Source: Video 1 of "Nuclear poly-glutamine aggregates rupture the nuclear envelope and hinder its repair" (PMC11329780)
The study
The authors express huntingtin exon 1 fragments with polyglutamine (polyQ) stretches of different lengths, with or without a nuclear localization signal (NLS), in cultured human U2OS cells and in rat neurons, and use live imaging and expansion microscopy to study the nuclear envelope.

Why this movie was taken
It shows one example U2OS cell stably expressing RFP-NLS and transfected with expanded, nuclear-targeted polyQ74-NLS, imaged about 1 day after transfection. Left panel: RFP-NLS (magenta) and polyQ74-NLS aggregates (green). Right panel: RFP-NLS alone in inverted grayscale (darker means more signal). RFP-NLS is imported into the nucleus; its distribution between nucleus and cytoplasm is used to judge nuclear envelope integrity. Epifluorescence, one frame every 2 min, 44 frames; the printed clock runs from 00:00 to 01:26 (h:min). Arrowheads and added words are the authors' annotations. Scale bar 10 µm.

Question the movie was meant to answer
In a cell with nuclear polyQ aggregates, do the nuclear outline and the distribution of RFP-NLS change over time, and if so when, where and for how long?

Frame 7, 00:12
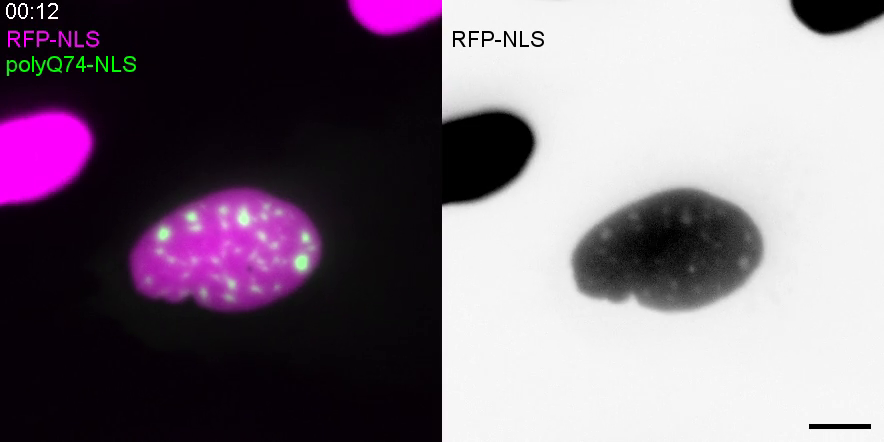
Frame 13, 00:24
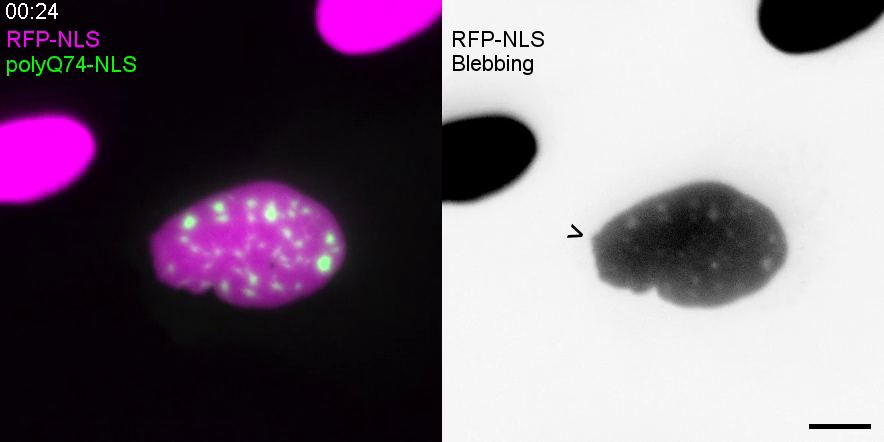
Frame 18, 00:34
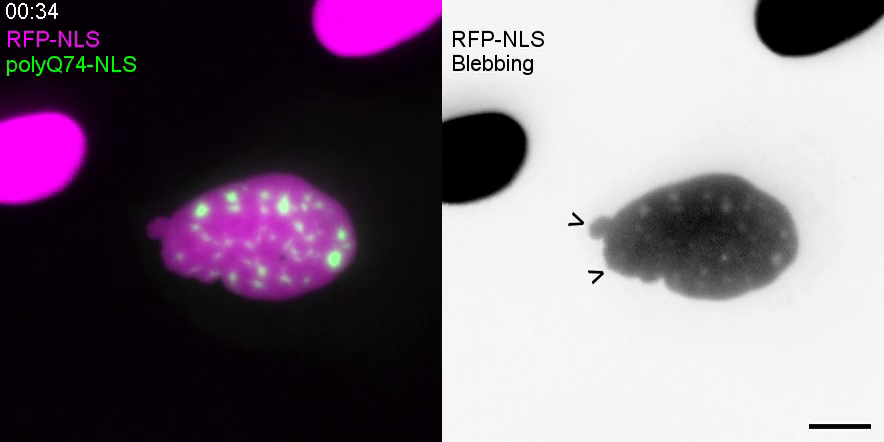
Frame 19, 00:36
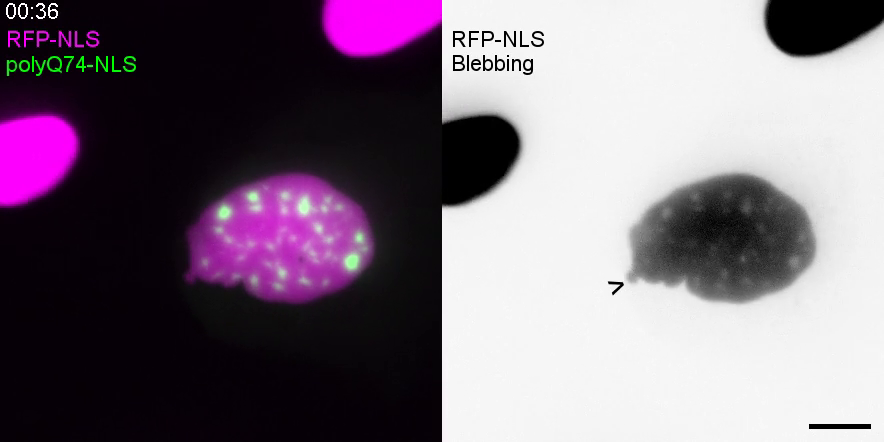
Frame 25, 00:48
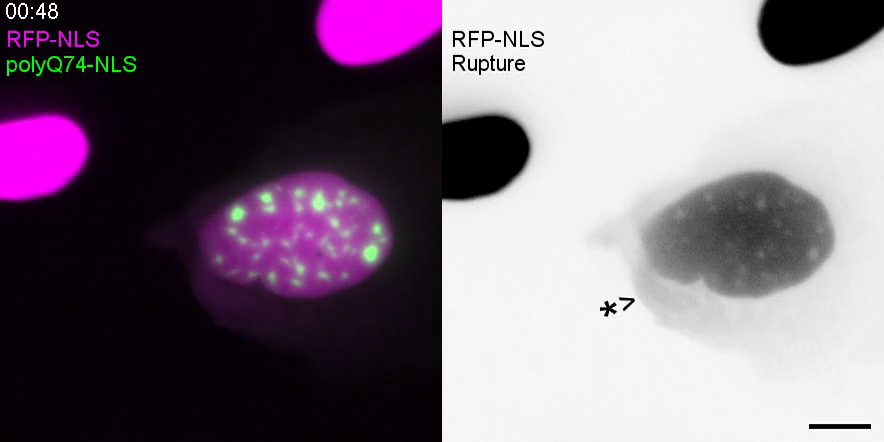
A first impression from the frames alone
One bleb is lost and another appears within the same 2 min step as the nucleus lurches forward and shortens. Seen: the roughly 3 µm upper bleb collapses to a shoulder, a necked bud appears at the lower site, and the rear flattens, without a clear cytoplasmic RFP-NLS rise. Inference: the two sites may be mechanically coupled, with stress or fluid released at one being shifted to another weak spot, rather than being independent lamina defects. Withdrawal of a complete herniation without visible leak would mean that a bleb of this size is reversible.

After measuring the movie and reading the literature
Cell-rear snap coincides with nuclear bleb swap
In one cell, once, the back of the cell snapped forward and within the same two minutes a small blister on the nucleus lost its round shape and a second one appeared 7-8 µm away; whether the first was pulled back in or pressed flat, and whether the snap caused the swap, is untested.

What could not be tested comes first. Cause needs faster imaging of many cells and a force perturbation; the first bleb's fate needs a membrane or lamin marker in 3D. What follows is one event in one cell.

A U2OS nucleus full of polyglutamine aggregates grows a blister at its trailing pole from 00:26 to 00:34. One frame later its neck is gone and a small bud stands at the lower rear corner, 7-8 µm away. The first reader saw this correctly. It falls in the only large nuclear jump among 43 steps: 3.4 µm, with the interior 4% shorter and 3% wider.

The brightened green channel adds the cell outline. The cell rear moves 27-53 px depending on the row, 41 px (6.6 µm) on the axis. The gap behind the nucleus narrows clearly off axis but only from 20 to 16 px on it. Neighbours move in other directions, so the stage did not jump. A sudden squeeze from the rear could flatten one bleb and push out another without the two weak spots communicating. That is inference, and counts limit it: the first bleb grew with no jump, the rupture came with none, and the one other movie able to test it, V2, shows none.

Withdrawal is not established. The pale, thin area at the rear should have dropped had the bleb gone back in. It went from 923 to 1025 px, reached 1317 before rupture, and fell to 700-740 after repair. Flattening fits, but two measurements oppose a strong form. The front control edge rose in the same frame, so blur may explain up to half of that rise. And the pale rim had not reached the lower site when the bud appeared (row 270: 6.1->5.9 px), so I drop the idea that it fed the bud. A nucleus thinned at its edge by the squeeze remains nearly as likely.

No rupture-scale leak accompanies the swap: integrated RFP changes -0.9%, against -15% at the real rupture, with cytoplasm doubling there. Fixed regions near the nucleus rise slightly at the swap and others fall. Loss of only the bleb's contents would be missed.

The paper reports multiple blebs here, shows one shrinking without RFP loss in Fig S1, and proposes weak lamina plus compression. I found no mention of the exchange. Reabsorption of blebs is published, and U2OS multi-site counts favour independence. What is left as new is a single live coincidence of cell-rear retraction with a bleb swap.

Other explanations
(1) Pressure or fluid hand-off between two weak spots, the first reader's idea, about 10% as main cause: timing fits; no rim joined the sites at frame 19, and U2OS multi-site counts favour independence. It could act together with the squeeze. (2) True withdrawal of bleb 1, with the pale rim being nucleus thinned or tilted by the squeeze, about 40% as its fate: for it, front control also rose at 19 and widefield cannot measure thickness; against it, the rear rim persisted to frame 24 and faded after rupture. (3) Bleb 1 burst and resealed within 2 min, about 10% as its fate: rupture-scale loss excluded, content-only burst not. (4) Coincidence of independent defects, about 20%: single event, jump not needed for the other bleb or ruptures. (5) Stage jump, defocus or dropped frame as the whole explanation, under 3%: neighbours move oppositely, clock continuous, new shape persists.

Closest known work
Nearest opened: PMC8928808 (Nucleus 2022) asks whether a pressure-relieving bleb makes other blebs and ruptures non-independent; counts of multi-site lamin-B-deficient blebs or scars on U2OS nuclei after constricted migration suggest independent events, favoured by high curvature and strain rate. Same: question, cell type, polar siting. Differs: counts after pore migration, no live exchange. PMC13761373 (opened): live NLS-GFP bleb histories in MEFs and HT1080; about half of blebs reabsorb, over 75% of secondary blebs do (MEF), and blebs stay after actin depolymerisation. Same: disappearance and multiple blebs. Differs: no cell-rear retraction. PMC8657813 and PMC3206950: search abstracts only. PMC4833568 (Denais 2016) not open. Left as new: one live record of a bleb losing its shape and another appearing in the same 2 min as a cell-rear retraction.

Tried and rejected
Stage jump: rejected by neighbour motion. Rupture at 18->19: rejected at the scale of the real rupture. Small leak from bleb 1 during frames 15-18: about 1 grey level, region-dependent, partly matched by background, not claimed. Second bleb fed by a continuous rim: the rim had not reached row 270 at frame 19, dropped. Dim-area columns of a check were zero because a wrong object was selected; redone in a check. First V2 script crashed, rerun in a check. Absolute-threshold widths in rows crossing arrowheads discarded.

